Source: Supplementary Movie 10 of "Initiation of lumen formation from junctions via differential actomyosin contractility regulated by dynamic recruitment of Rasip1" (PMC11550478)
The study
The authors film blood vessel cells in living, anaesthetised zebrafish embryos, in the dorsal longitudinal anastomotic vessel (DLAV), to ask how cell-cell junctions and the apical (future lumen-facing) membrane become and stay separate compartments. They test the role of Rasip1, a vascular regulator of Rho GTPases.

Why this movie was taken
It follows the junction protein Cdh5 (VE-cadherin) in a rasip1 ubs28 null mutant, imaged from 32 hours post-fertilization. The only marker is Cdh5-Venus, shown in inverted grey (darker means more signal). Top panel: Cdh5-Venus alone. Bottom panel: the same images with red arrows (a quiver plot) from automatic particle image velocimetry, giving the direction and relative size of local Cdh5 movement; the arrow scale is not stated. The printed clock runs from 0 to 280 s, with about 11 distinct frames, so roughly 28 s apart. No scale bar is visible.

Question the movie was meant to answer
Without Rasip1, how does Cdh5 move over a few minutes, in which directions, and does its distribution change?

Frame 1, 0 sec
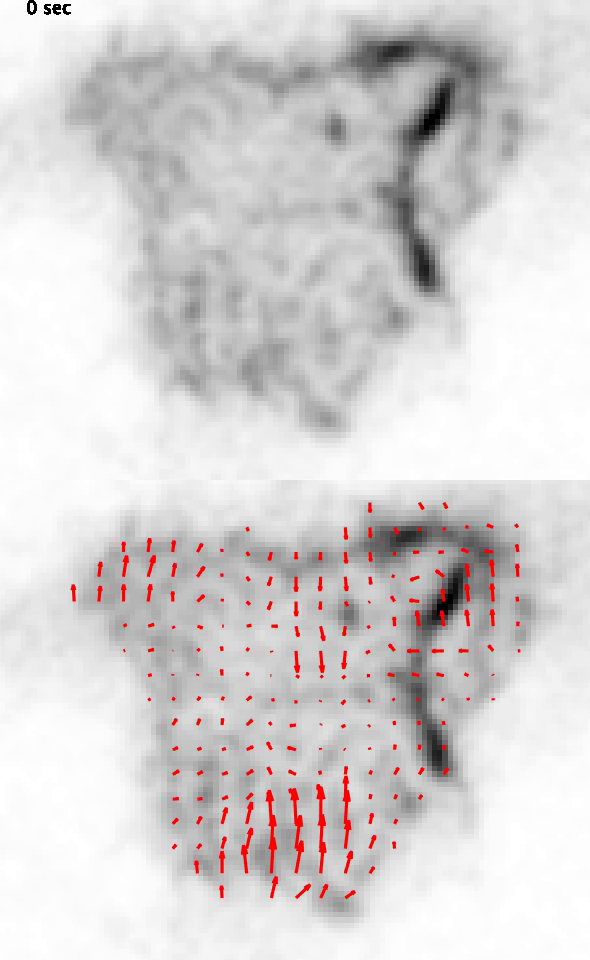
Endothelial cells in the DLAV are building a vessel here, by joining neighbouring sprouts and opening a lumen between them. Cdh5 (VE-cadherin) binds its counterpart on the next cell, and its tail couples through catenins to actin. In normal anastomosis, a first spot of contact widens into a junctional ring, and Cdh5 is cleared from the enclosed membrane, which becomes apical and faces the lumen. Rasip1, acting with partners such as Radil and Arhgap29, is known to restrain RhoA-driven contractility. This movie asks whether Cdh5 still flows toward junctions and stays there without it.

At the start, the mutant cells have concentrated Cdh5 unevenly. It is dense in a kinked, thick-and-thin junction and in an arc beside one end, but much of the remaining surface carries a weaker, mesh-like signal with an isolated cluster. That is compatible with incomplete clearance, although surface Cdh5 and Cdh5 in vesicles cannot be separated here, and without an apical marker I cannot say which membrane this is. The velocimetry gives no single direction: the longest arrows run inward from the border farthest from the arc, others run inward from the opposite border, and those beside the junction mostly run along or across it. Whether these flows persist needs later frames.

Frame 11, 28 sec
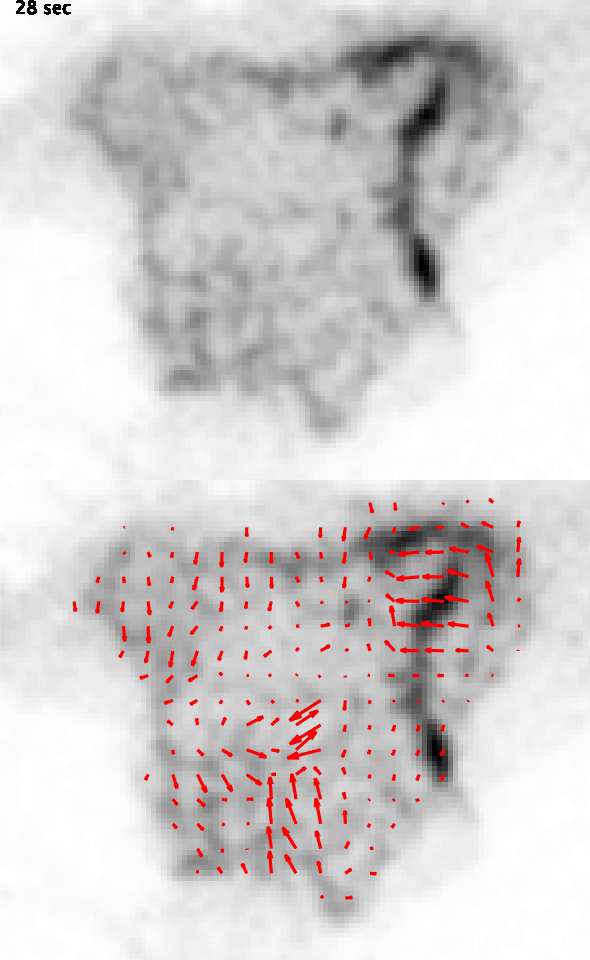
The cells keep their junctional Cdh5 in place while the weaker Cdh5 over the rest of the surface rearranges without a common direction. The kinked junction keeps its two dense segments and thinner middle, as expected if adhesion and actin coupling hold Cdh5 there. Its segment near the arc has shifted slightly toward the broad meshwork, and the arrows there, previously mostly along the junction, now point across it. That fits a small sideways displacement of the junction, perhaps from uneven actomyosin tension, better than Cdh5 leaving it.

Inward movement from the border farthest from the arc persists, though weaker and narrower, while arrows at the corner away from the junction have reversed. Neighbouring arrows in the central mesh oppose each other, so local reshuffling, vesicle movement or tracking error in this faint texture are all possible. The mesh and isolated cluster remain, with no visible clearance toward the junction over 28 seconds.

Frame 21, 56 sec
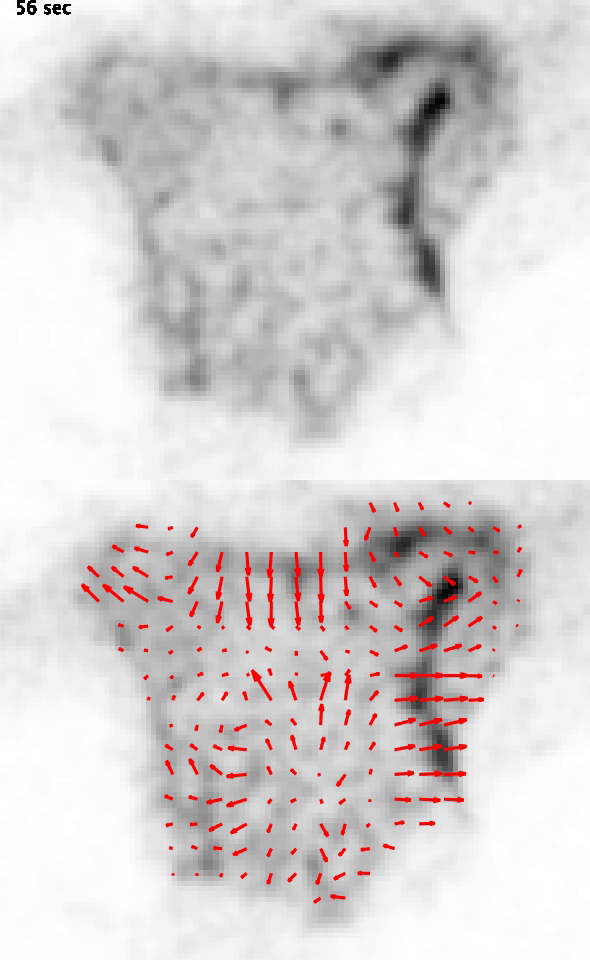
The junction swings back: arrows along most of its length now point away from the broad meshwork, reversing the displacement near the arc. They are similar on both sides of it, so the junction and adjacent membrane probably shift together, rather than Cdh5 being delivered into it from the mesh. Fluctuating actomyosin tension could produce this to-and-fro movement, as could slight tissue drift, though other regions move differently.

Cdh5 within the junction is also less even. The segment near the arc is now densest at its arc-facing end, the middle shows a clearer patch, and the far segment has paled. Local cluster rearrangement or a small focus change could explain this.

Inward flow from the border farthest from the arc has largely broken up, so it was not sustained, while inward arrows from the opposite border have strengthened. The mesh reshuffles and the isolated cluster remains, with no clear net loss of Cdh5 from this surface.

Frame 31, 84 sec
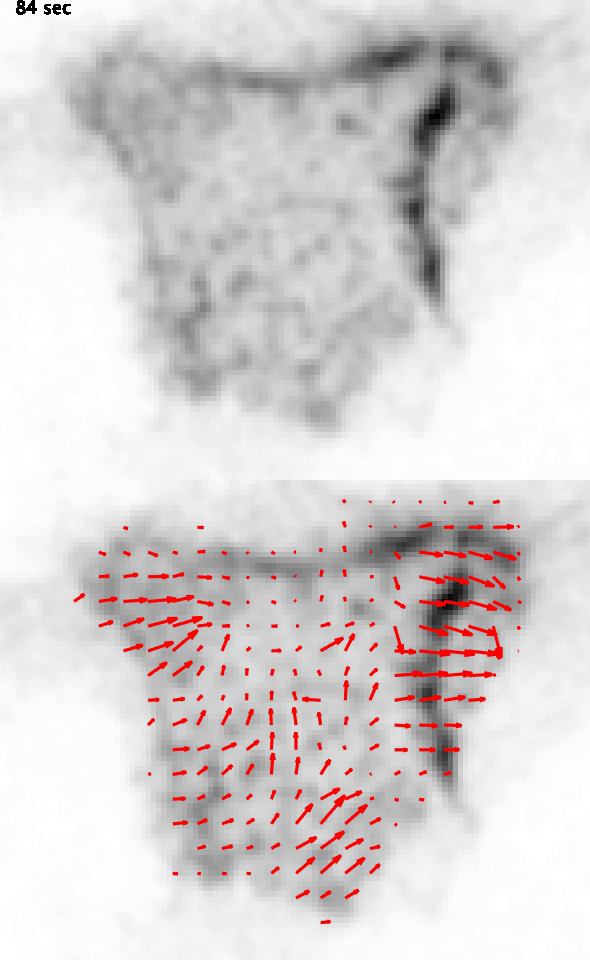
The mutant vessel wall now moves more as one piece. The junction, the arc, the opposite border and the border farthest from the arc all shift in the same direction by broadly similar small distances, so vessel drift or a pull shared across the cells explains much of this movement. It continues the junction's displacement away from the mesh, but this time the opposite border follows. The arrows therefore need not show surface Cdh5 being delivered into the junction: they run straight across it and into the arc.

Drift does not explain everything. Arrows in the central mesh run toward the arc-side border instead, and those near the border farthest from the arc slant between the two directions, so local cortical pulling or cluster movement may be added to the shared shift. The strong inward arrows at the arc-side border have almost vanished, so that flow did not last.

Cdh5 along that border now forms a more continuous band leading into the arc, perhaps by cluster alignment or a focus change. The mesh and isolated cluster persist, so this brief common movement brings no clear clearance.

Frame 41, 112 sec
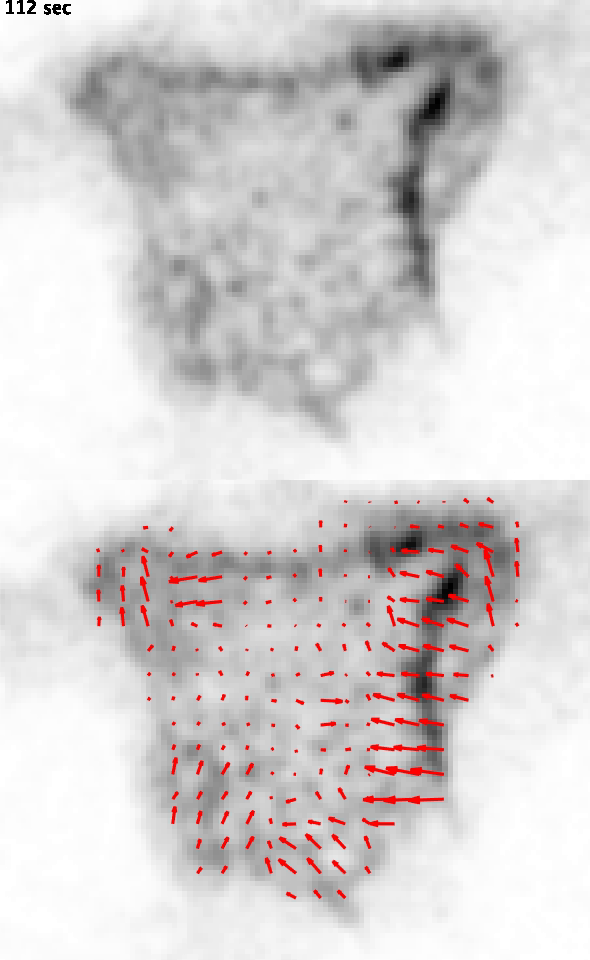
The junction swings back toward the broad meshwork, its second clear reversal, so the mutant cells are shifting it to and fro rather than carrying Cdh5 steadily one way. Arrows through the junction and the membrane beside it turn together, but fade a short distance into the mesh, where the centre is nearly still, and the opposite border does not follow them sideways. Drift of the whole vessel therefore explains this poorly; locally fluctuating actomyosin tension is a plausible cause, though not visible here.

The shared direction seen at 84 s has collapsed. The corner away from the junction reverses to outward movement, while flow from the border farthest from the arc still runs inward but partly turns away from the junction.

Cdh5 in the junction's far segment pales clearly, from a peak of about 3.3 times the mesh level to about 2.6, which leaves the middle as the denser part. Local dispersal, movement along the junction or a focus change could do this. Cdh5 is also concentrated in a compact patch on the arc-side border and denser at the corner away from the junction. A small pale gap and a thin projection appear at the far border; one frame cannot separate local clearing from reshuffling or focus change. Elsewhere the mesh and isolated cluster persist, so Cdh5 remains broadly uncleared.

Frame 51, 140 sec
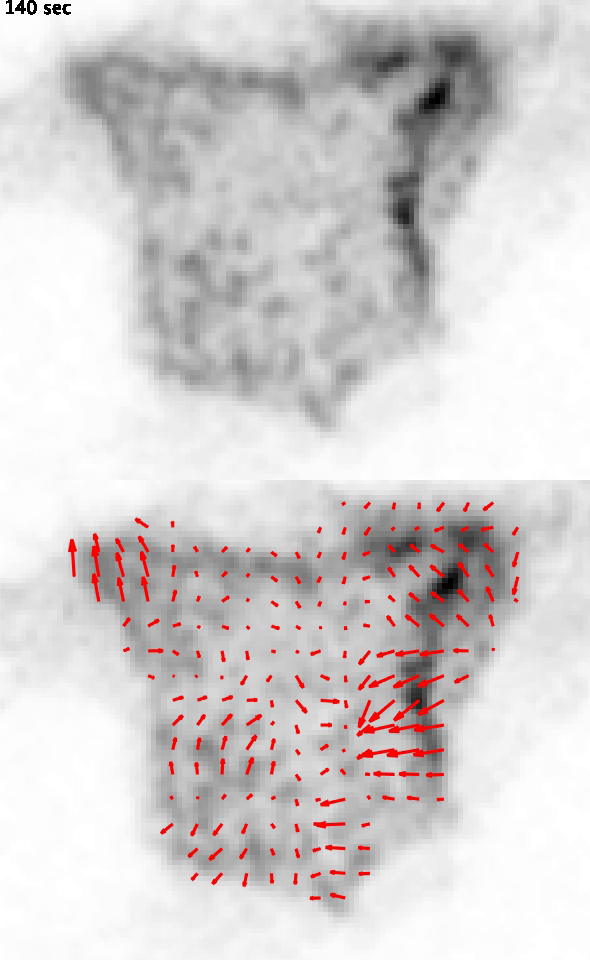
The mutant junction keeps moving toward the broad meshwork, so this swing lasts two intervals, like the previous one away from it, but the parts of the junction now move differently. Arrows on the segment near the arc angle toward the arc-side border, while those along the middle and far segment point into the mesh, some angled away from the arc. The dense middle patch has shifted the same way, sharpening the kink. Uneven actomyosin pulling along the junction could bend it like this. As before, arrows shrink sharply a short way into the mesh, which again argues against whole-vessel drift.

Cdh5 in the compact patch on the arc-side border has paled, while the arc's outer corner is denser; redistribution or focus change could do this. The pale gap at the far border has filled in, so it was not lasting clearance. Flow there now splits, outward at the edge and inward deeper in. The isolated cluster is no longer distinct, but the mesh persists as small clusters, without net clearing toward the junction.

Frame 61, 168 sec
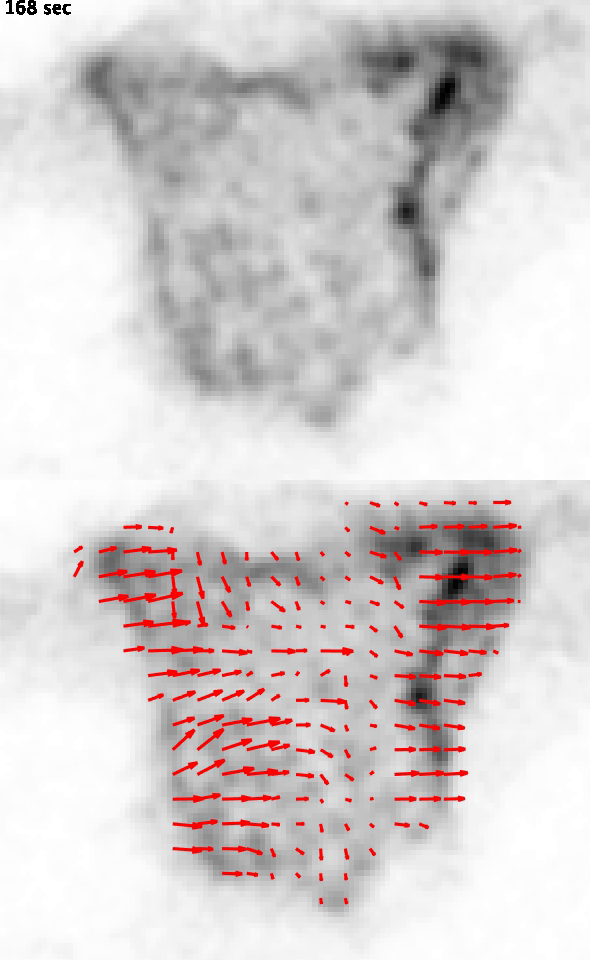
The mutant junction reverses a third time, now moving away from the broad meshwork, so the two-interval swing toward it did not become sustained flow. Arrows through the arc, junction and adjacent membrane are nearly parallel, pointing to a shared displacement rather than Cdh5 sliding along the junction.

The border opposite the junction moves the same way, at least as far, and its outline has shifted inward. Vessel or embryo drift is therefore more plausible here than in the last two intervals. It is probably not the whole story: arrows in the central mesh are short and mixed, and those beside the arc-side border turn inward. Weak tracking of faint texture could account for part of that, while local cortical contraction could add to the border's inward movement.

Cdh5 in the middle of the junction has condensed into a smaller patch, with thinner stretches beside it. At the corner away from the junction, Cdh5 that was denser but diffuse at 112–140 s has gathered into a distinct spot, about 2.4 times the mesh level. Clustering or a focus change could explain both. The mesh persists, slightly smoother toward the arc-side border, so this mostly junction-directed movement has not clearly cleared Cdh5 from the surface.

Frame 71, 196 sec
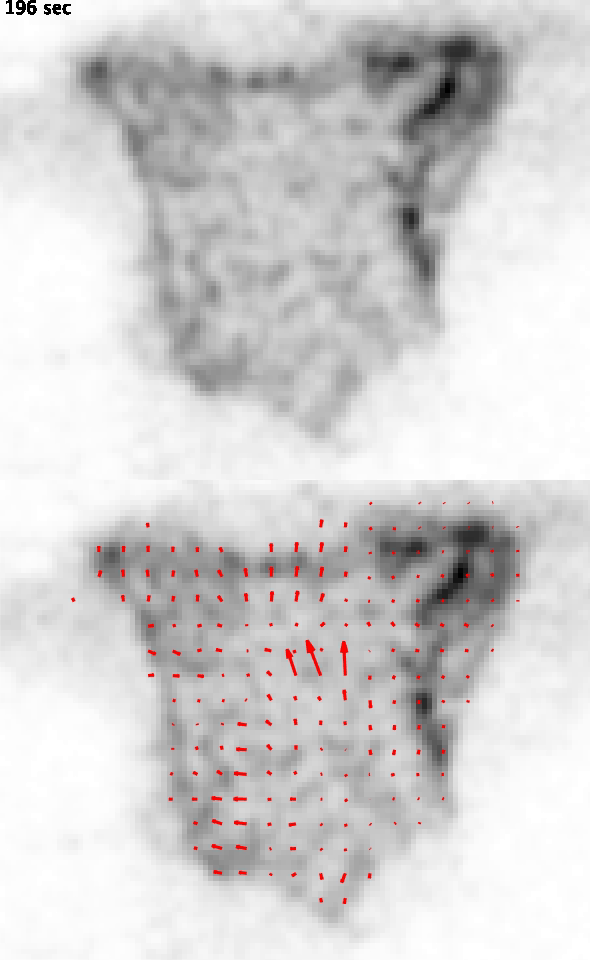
The mutant junction nearly stops here, so its third swing ends without becoming sustained flow. Arrows along the junction and arc shrink to dots, and its middle and far segment have scarcely shifted sideways, so the pause is real. Arrows at the border opposite the junction turn from inward to weakly outward, and those along the arc-side border turn outward too. The inward movement at 168 s was therefore transient, fitting fluctuating tension or drift.

One patch of the surface behaves differently. Three long central arrows point toward the arc-side border, and a small Cdh5 cluster there has shifted that way while the texture nearer the far border stays put. The clusters can thus probably move locally without the junction, perhaps pulled by cortical actomyosin, although in such faint texture the loss of one cluster and appearance of another could look similar.

Cdh5 near the arc now forms a longer, curved dense bar, joined to the middle patch by a paler stretch with a small side branch. Along the arc-side border it has broken into beads. Clustering and local junction remodelling could produce this, but the whole mesh also looks crisper, so sharper focus contributes. Cdh5 still covers the surface between the borders, without visible clearing.

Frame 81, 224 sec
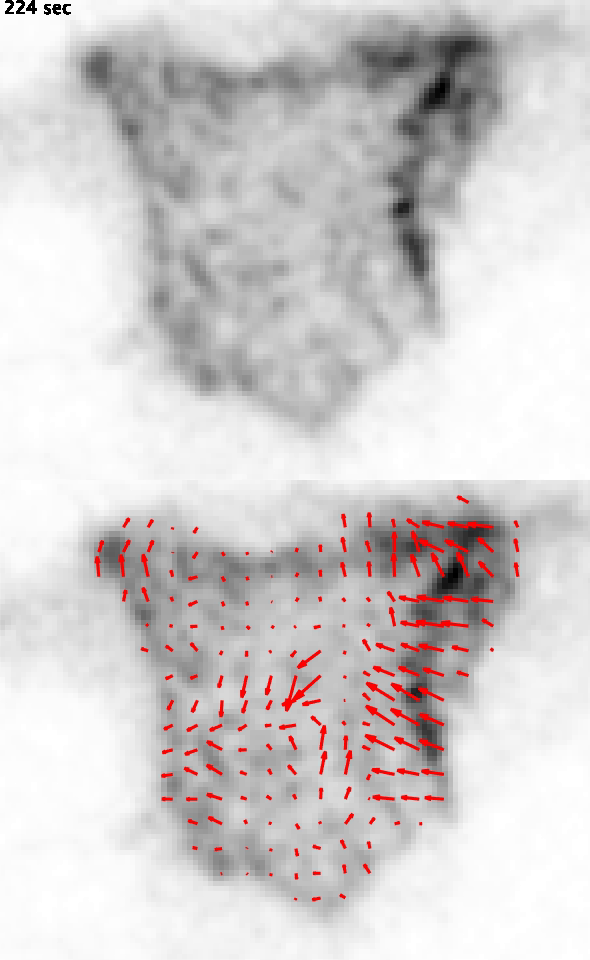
The mutant cells swing the junction back toward the broad meshwork, a fourth reversal after the near-standstill at 196 s, so junctional Cdh5 still moves to and fro without settling into one direction. The middle patch and far segment have shifted that way, and the arrows cross the junction nearly in parallel, turning toward the arc-side border near the arc. They fade abruptly inside the mesh, and the opposite border moves less than half as far, so local cortical tension, probably from actomyosin, explains this better than whole-vessel drift.

The long central arrows now point roughly opposite to those at 196 s, and the faint central texture has shifted back with them. The small cluster there elongates rather than travelling on, so surface Cdh5 probably jitters locally instead of streaming to a border.

Cdh5 has become more continuous along the junction: the curved bar near the arc is shorter, while the paler stretch to the middle patch has filled in. The beads on the arc-side border have blurred together. Local recruitment, cluster rearrangement or a focus change could each contribute. Away from the junction, the cells retain mesh-like Cdh5, so this strong movement brings no visible clearance.

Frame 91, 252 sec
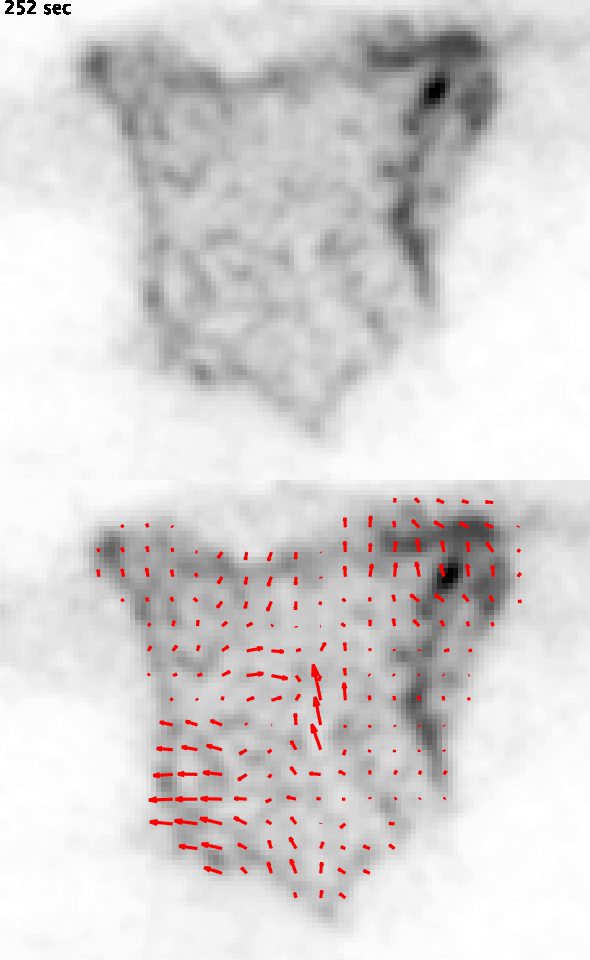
The mutant junction pauses again, so the strong swing toward the mesh at 224 s did not become lasting flow. Arrows along its middle and far segment shrink to dots, and only the part near the arc still moves, now toward the arc-side border. Movement has instead shifted to the opposite border, where the half away from the arc bulges slightly outward while the junction stays nearly still. Two sides of one vessel moving at different times fits local changes in cortical tension, probably from actomyosin, better than whole-vessel drift. The long central arrows turn yet again, but the cluster there has faded and the texture fits a shift hardly better than no movement, so they are weak evidence of flow.

Cdh5 near the arc has condensed into a compact spot, set apart from a more continuous band along the arc-side border, while the dense middle patch has paled and spread into the far segment. Clustering, exchange along the junction or a focus change could each do this. The mesh persists across the surface, still without net clearance of Cdh5.

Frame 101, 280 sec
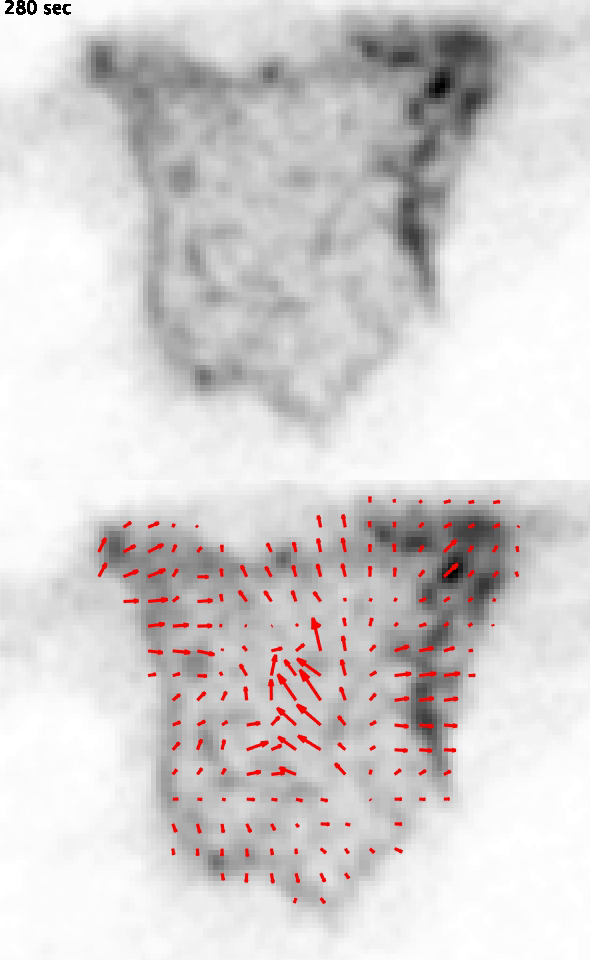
The mutant junction swings away from the broad meshwork after its pause, a fifth reversal, so nearly five minutes end without sustained one-way Cdh5 flow. Arrows cross its middle and far segment in parallel, while those near the arc tilt toward the arc's outer corner. The arc-side half of the opposite border moves inward the same way, by about the same distance, so drift may contribute. But the arc-side border moves outward and the other half of the opposite border has stopped bulging, so local cortical tension probably contributes too. In the central mesh, the long arrows again point mostly toward the arc-side border, and the texture shifts with them, a movement the junction does not share.

Cdh5 in the junction and along the arc-side border has broken into clusters, and a round spot appears in the mesh, possibly a vesicle or focus change. The surface keeps its mesh throughout: Cdh5 moves, but without visible net clearance toward the junction. If anything, the junction stands out less from the surface, at about 2.1 times its level against 2.6 at the start. That fits failed segregation without Rasip1, though this movie alone lacks the wild-type comparison needed to attribute it.

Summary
Endothelial cells adhere through Cdh5, which links neighbouring cells and couples to actin. During lumen formation, Cdh5 normally concentrates in a junctional ring and leaves the apical membrane inside it, and Rasip1 is known to limit RhoA-driven contractility. In this mutant, Cdh5 starts dense in a kinked junction and nearby arc, with a weaker mesh across the remaining surface (0 s). Widespread Cdh5 inside fuzzy borders is also reported for the presumed apical compartments of other rasip1 mutants [PMC11564304], so this surface is probably apical.

The junction then moves to and fro. It shifts away from the mesh at 56–84 s, toward it at 112–140 s, away at 168 s, toward it at 224 s and away at 280 s, with near-pauses at 196 and 252 s. Arrows usually cross the junction and adjacent membrane together, so the structure is displaced rather than visibly fed with Cdh5. At 84 and 168 s the opposite border moves too, so drift contributes; at 112, 140 and 224 s it largely does not, so fluctuating actomyosin tension is more probable.

Cdh5 meanwhile regroups: the two dense junctional bars of 0 s become several clusters by 280 s, the far bar paling most at 112 s. The mesh changes pattern but persists, and some of its clusters shift locally without the junction (196, 224, 280 s).

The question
Partly answered. Cdh5 moves locally and changes direction within tens of seconds. Many arrows at 84 s point toward the junction or arc-side border, but at 140 s junctional arrows point into the mesh, as they do at 224 s. No sustained flow toward junctions appears.

Distribution changes in detail, but Cdh5 remains across the intervening surface. The junction stands out less, from about 2.6 times the surface level at 0 s to 2.1 at 280 s, and the opposite border stays near 1.2 times. In the study's own wild-type movie a thin ring encloses a nearly dark interior, its rim about four times brighter early on, though the recordings are not matched. That fits failed segregation. In rasip1 mutants of this vessel, myosin is reported to accumulate in the apical compartment, where its pull is proposed to draw junctional Cdh5 inward [PMC11564304]; in mouse aorta, by contrast, clearance is reported to need Cdc42 rather than RhoA [PMC8380458]. This movie shows neither cause: it has no myosin or apical marker, and velocimetry does not measure net Cdh5 transport.

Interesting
1. The junction reverses roughly every 56 s (56, 112, 168, 224, 280 s), a full cycle near 112 s. Pulsed, myosin-rich junctional constrictions occur in the wild-type DLAV [PMC11564304], so pulsing need not be a mutant trait. Confidence is low: the distance between the junction and the opposite border does not follow this rhythm, drift contributes, and with 28 s sampling faster motion such as heartbeat could alias. Second-scale imaging with a myosin reporter, before and after ROCK inhibition, would test it.

2. The strip of membrane beyond the junction narrows by roughly a quarter to a third between 28 and 112 s and stays narrow, while Cdh5 near the arc becomes more crowded. Local contraction could compact it, or the vessel could tilt. The narrowing is fairly clear, its cause uncertain. Three-dimensional imaging with a membrane marker would separate these.

3. The corner away from the junction gathers Cdh5: its peak rises from about 1.6 times the mesh level at 0 s to 2.1 at 112 s and 2.4 at 168 s, and stays near 2.5 to the end. Cells may still concentrate Cdh5 locally without clearing the mesh. The rise is lasting, but focus or tilt could contribute. Photoconverting mesh Cdh5 would show whether it reaches the corner, and a ZO-1 marker whether that site is junctional.

